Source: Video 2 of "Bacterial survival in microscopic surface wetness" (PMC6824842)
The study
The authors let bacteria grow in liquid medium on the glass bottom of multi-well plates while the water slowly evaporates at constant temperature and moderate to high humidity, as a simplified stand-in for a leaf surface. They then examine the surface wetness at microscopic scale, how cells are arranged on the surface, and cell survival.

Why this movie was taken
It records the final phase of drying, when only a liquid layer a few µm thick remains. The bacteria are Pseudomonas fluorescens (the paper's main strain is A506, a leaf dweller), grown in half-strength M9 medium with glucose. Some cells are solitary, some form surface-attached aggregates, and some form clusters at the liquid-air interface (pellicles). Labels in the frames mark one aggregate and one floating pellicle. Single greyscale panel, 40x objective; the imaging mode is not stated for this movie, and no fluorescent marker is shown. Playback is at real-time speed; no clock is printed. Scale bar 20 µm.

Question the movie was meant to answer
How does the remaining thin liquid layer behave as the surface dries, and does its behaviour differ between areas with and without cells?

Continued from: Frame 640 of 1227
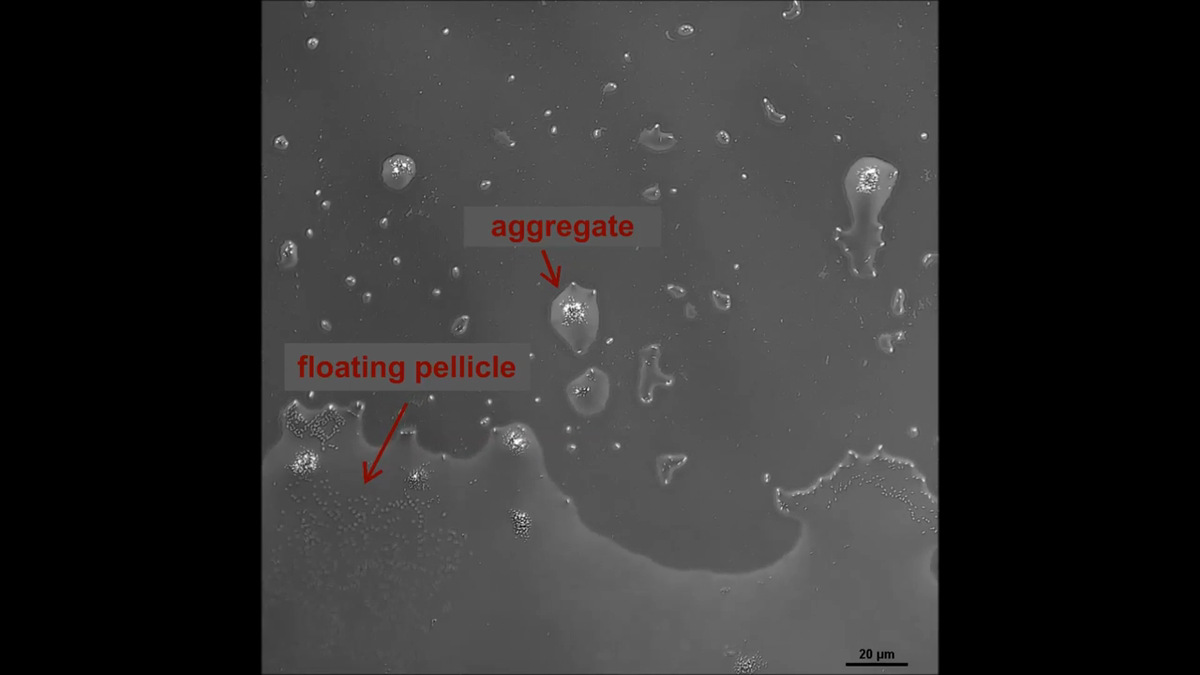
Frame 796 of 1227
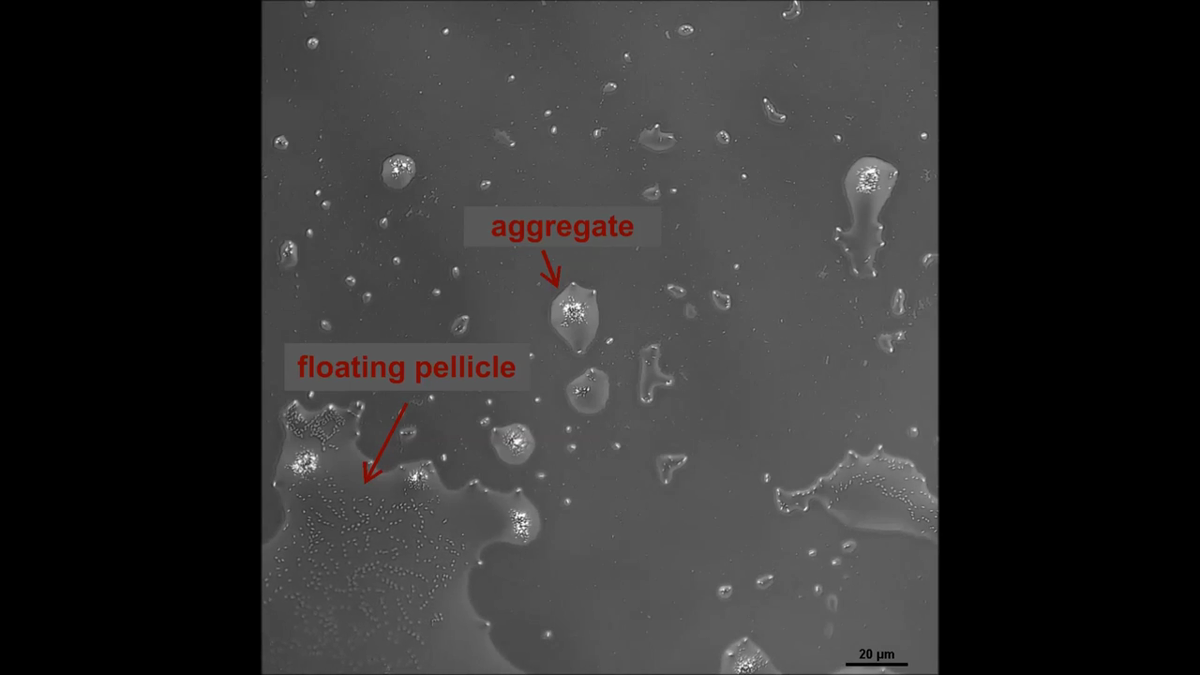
The bacteria have now partitioned the last continuous film, and a whole raft has been cut off together. The dry notch at the field margin widens, meets the main dry area by way of a thin liquid web, and breaks through. This leaves the right-hand raft in a shared puddle over 50 µm long. The web's cells keep small droplets, while faint patches without visible cells mark where the rest of it broke.

Film without rafts retreats more than 30 µm and leaves the field, whereas the pellicle's leading margin falls back only about 10 µm before catching on clumps and single cells. A mid-field aggregate pinches off with a droplet about 14 µm wide, and the next aggregate takes over as the corner anchor. Pellicle cells sharpen in turn away from the edge, strengthening the view that they are settling.

Droplets isolated earlier keep their outlines, so their loss is far slower than the film's retraction. Pinned edges could still hide thinning; concentrated salts probably slow evaporation.

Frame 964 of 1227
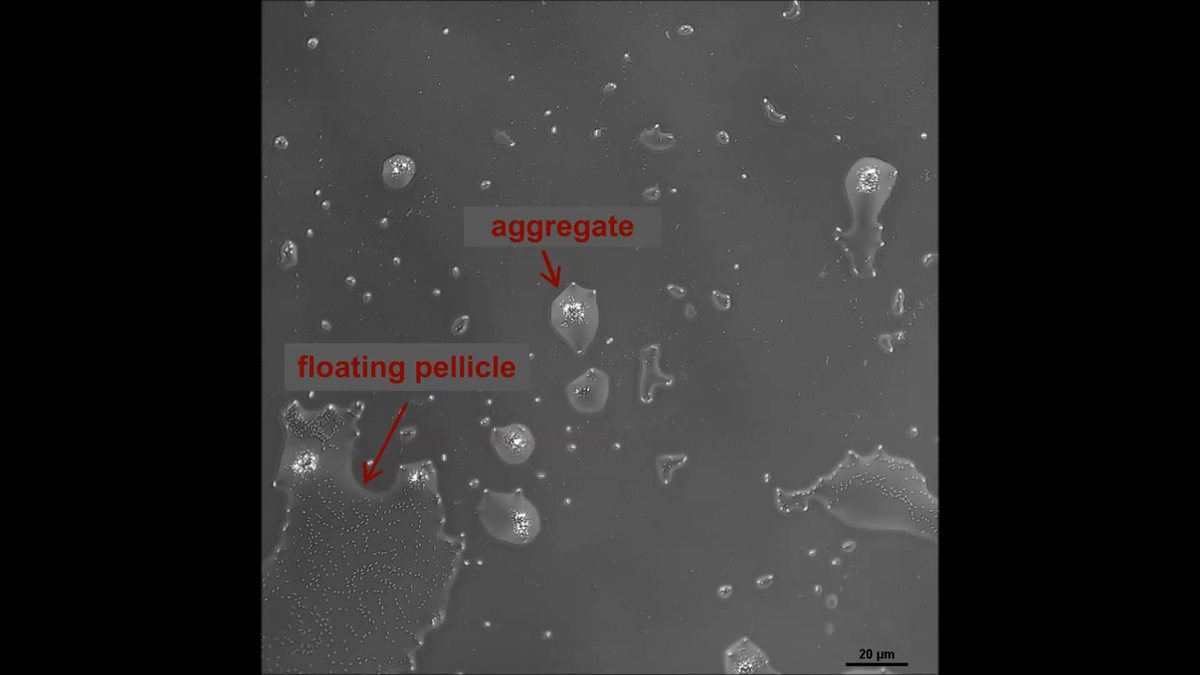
The labelled pellicle has become a pinned raft that holds most of the remaining visible film. The corner aggregate lets go early, keeping a droplet about 19 µm long, and the film beside the raft, where cells are few, falls back up to about 35 µm. The edge then reaches the raft's outer cells, which brighten in a row and hold it in small scallops; a similar line forms on the opposite flank. Later retreat there is slight, so a dense raft resists far longer than scattered cells.

The weak point is a gap without raft cells between two attached groups. A notch opens there slowly, then deepens quickly late in the interval to about 10 µm, stopping for now near the first raft cells.

The raft's far cells are now as sharp as the rest and their pattern stays fixed, so the whole sheet has probably settled onto the glass; it is no longer truly floating. Earlier droplets persist, but whether their cells survive cannot be read here.

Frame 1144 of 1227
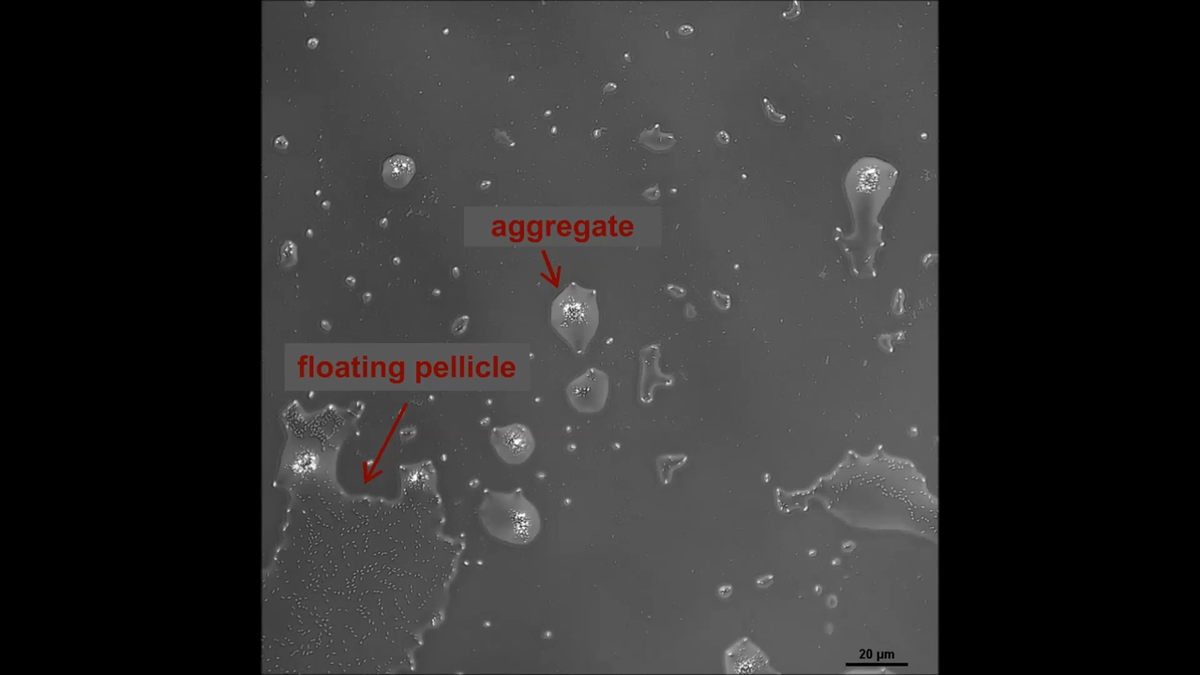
The settled raft has stopped the last active retreat, and its marginal cells now act as a pinning line. The notch that was breaking in between the two attached groups moves only another 2 µm or so inward before it meets the first raft cells. Two or three of these brighten, and its rounded floor flattens into a scalloped line along them. The edge also slips sideways through film without raft cells, about 5 µm toward the left-hand aggregate, until it reaches a short row of cells that brightens and holds it. One cell at the notch's mouth is drawn out on a thread of liquid and left outside with a tiny droplet. Most of this happens early, and the edge hardly moves afterward.

Capillary retraction has probably reached a temporary balance, because closely spaced pins leave only short arcs, which must curve sharply to pass between cells. The raft's cells hold their pattern, which fits settlement on the glass.

Elsewhere the isolated droplets and the right-hand puddle are unchanged in outline, supporting slow loss after isolation. Continued thinning and cell survival remain unseen.

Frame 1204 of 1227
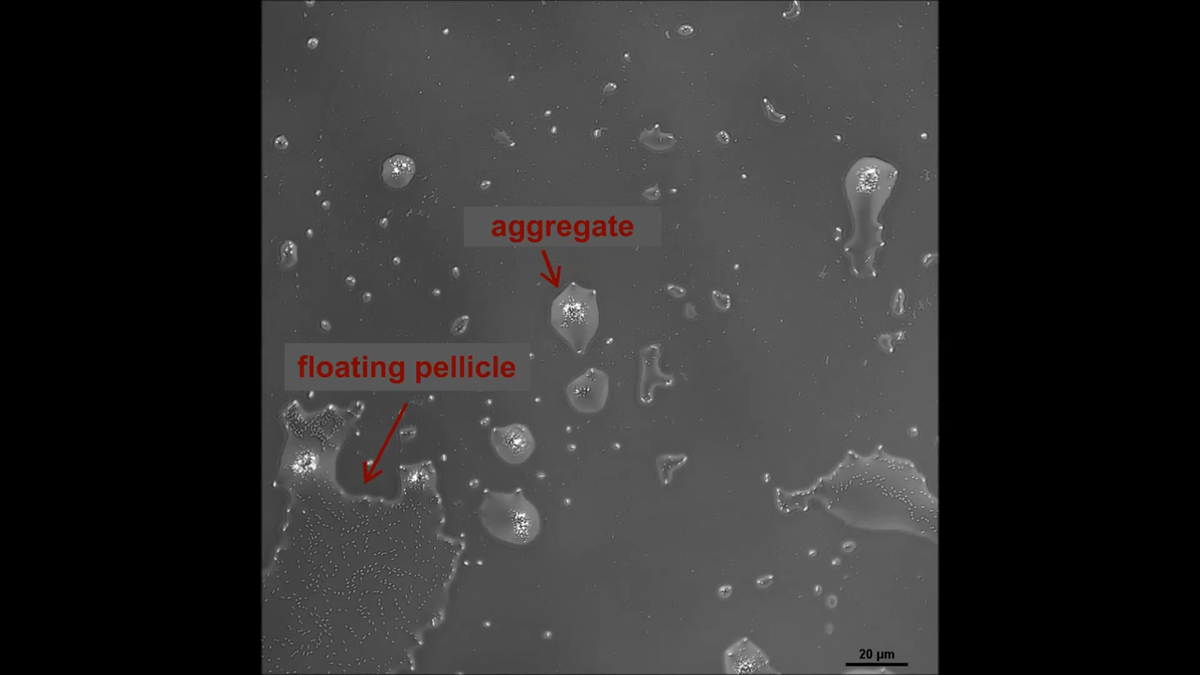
The upper-right aggregate's isolated droplet is still losing ground, and one of the flanking cell groups that had shared its water has now been cut off. A cell or pair at the corner of the droplet's tail breaks away early in the interval, the edge snaps back about 3–4 µm to the next pinning cell, and the detached cells keep a droplet only about 5 µm long. The outline then stays still.

This corrects my view that isolated droplets only wait unchanged. The sudden release after a long hold suggests that evaporation slowly thins a pinned droplet until its weakest link fails, though slow relaxation within the droplet could do the same. For those cells it means a much smaller water reserve; this study reports better survival in larger droplets, but survival cannot be read here.

The settled raft, the right-hand puddle and the other droplets hold their outlines, so pinning still dominates elsewhere.

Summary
*Pseudomonas fluorescens* cells break up a drying film of medium and hold part of it as private or shared droplets. The film is intact at frame 1. By frame 154 a liquid edge is retracting through it, faster than local evaporation alone would explain, so capillarity probably drives it. Lone cells snag the edge briefly and keep tiny droplets. Large attached aggregates hold it longer: the upper-right one resists from about frame 211 until its bridge snaps after frame 397, the upper-left one separates by frame 397, and the labelled one by frame 640. Flanking single cells widen the pools they share. The floating rafts first drift and fade while cells on the glass stay sharp, so the liquid surface probably rises under them. They then sharpen as the edge nears, the right-hand raft from about frame 355 and the labelled pellicle from about frame 500, probably as that surface lowers them to the glass, and their marginal cells become pinning lines. One raft is cut off by frame 796, and the labelled pellicle stops the last retreat soon after frame 964. Droplets then mostly persist, though one cell group breaks away by frame 1204. At real-time playback, all this probably takes under a minute.

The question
The movie answers this clearly for the position of the liquid, partly for its volume and fate. Film over bare glass retreats in smooth arcs and leaves mostly dry-looking surface, whereas cells pin the edge and stay wet (frames 241 and 397). Larger groups generally keep more liquid, in line with the study's own counts (PMC6824863), but neighbours and the way a neck breaks also matter: small clusters sometimes hold wide puddles (frame 796). Dense rafts keep the largest areas (frame 1204). The fine specks on bare glass could be cell-free microdroplets or residue. Droplet thickness, long-term drying and cell survival are not shown. This movie has no inert particles, but the study reports that resin microbeads can also retain wetness when solutes are present (PMC6824863), so pinning need not be specifically bacterial.

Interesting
1. Scattered cells enlarge a neighbour's water. Single cells propped open the upper-right aggregate's bridge and joined its droplet (frames 355–490). Settling near others could therefore bring a shared hydration benefit. I am confident of the pinning, unsure of the benefit. Track survival with a viability dye against droplet size and neighbour spacing.

2. Pellicles appear to be carried by flow, then land and change niche. The right-hand raft drifts more than 20 µm and deforms (frames 1–313). The labelled pellicle loses about two thirds of its contrast and regains it (frames 1–796), while lone attached cells still under the film hold theirs, so a shift of the whole focus does not explain it. Raft cells then keep a fixed pattern and pin the edge (frames 490–1144). Drying might seed surface colonies this way. I am fairly confident. Confocal stacks with a dyed liquid, followed by rewetting, would show film depth and whether the cells stay attached.

3. Dark cores in wet-film aggregates disappear in two ways. In three aggregates they vanish within about three frames while the cells stay put and the edge is still far away (near frames 30, 280 and 408); in others they brighten gradually as the edge approaches. The sudden losses might be exposed tops rewetting or bubbles collapsing, and the gradual ones a tilting meniscus; my confidence is low. Interferometry of film height, and matrix-deficient mutants, could separate surface shape from matrix effects.

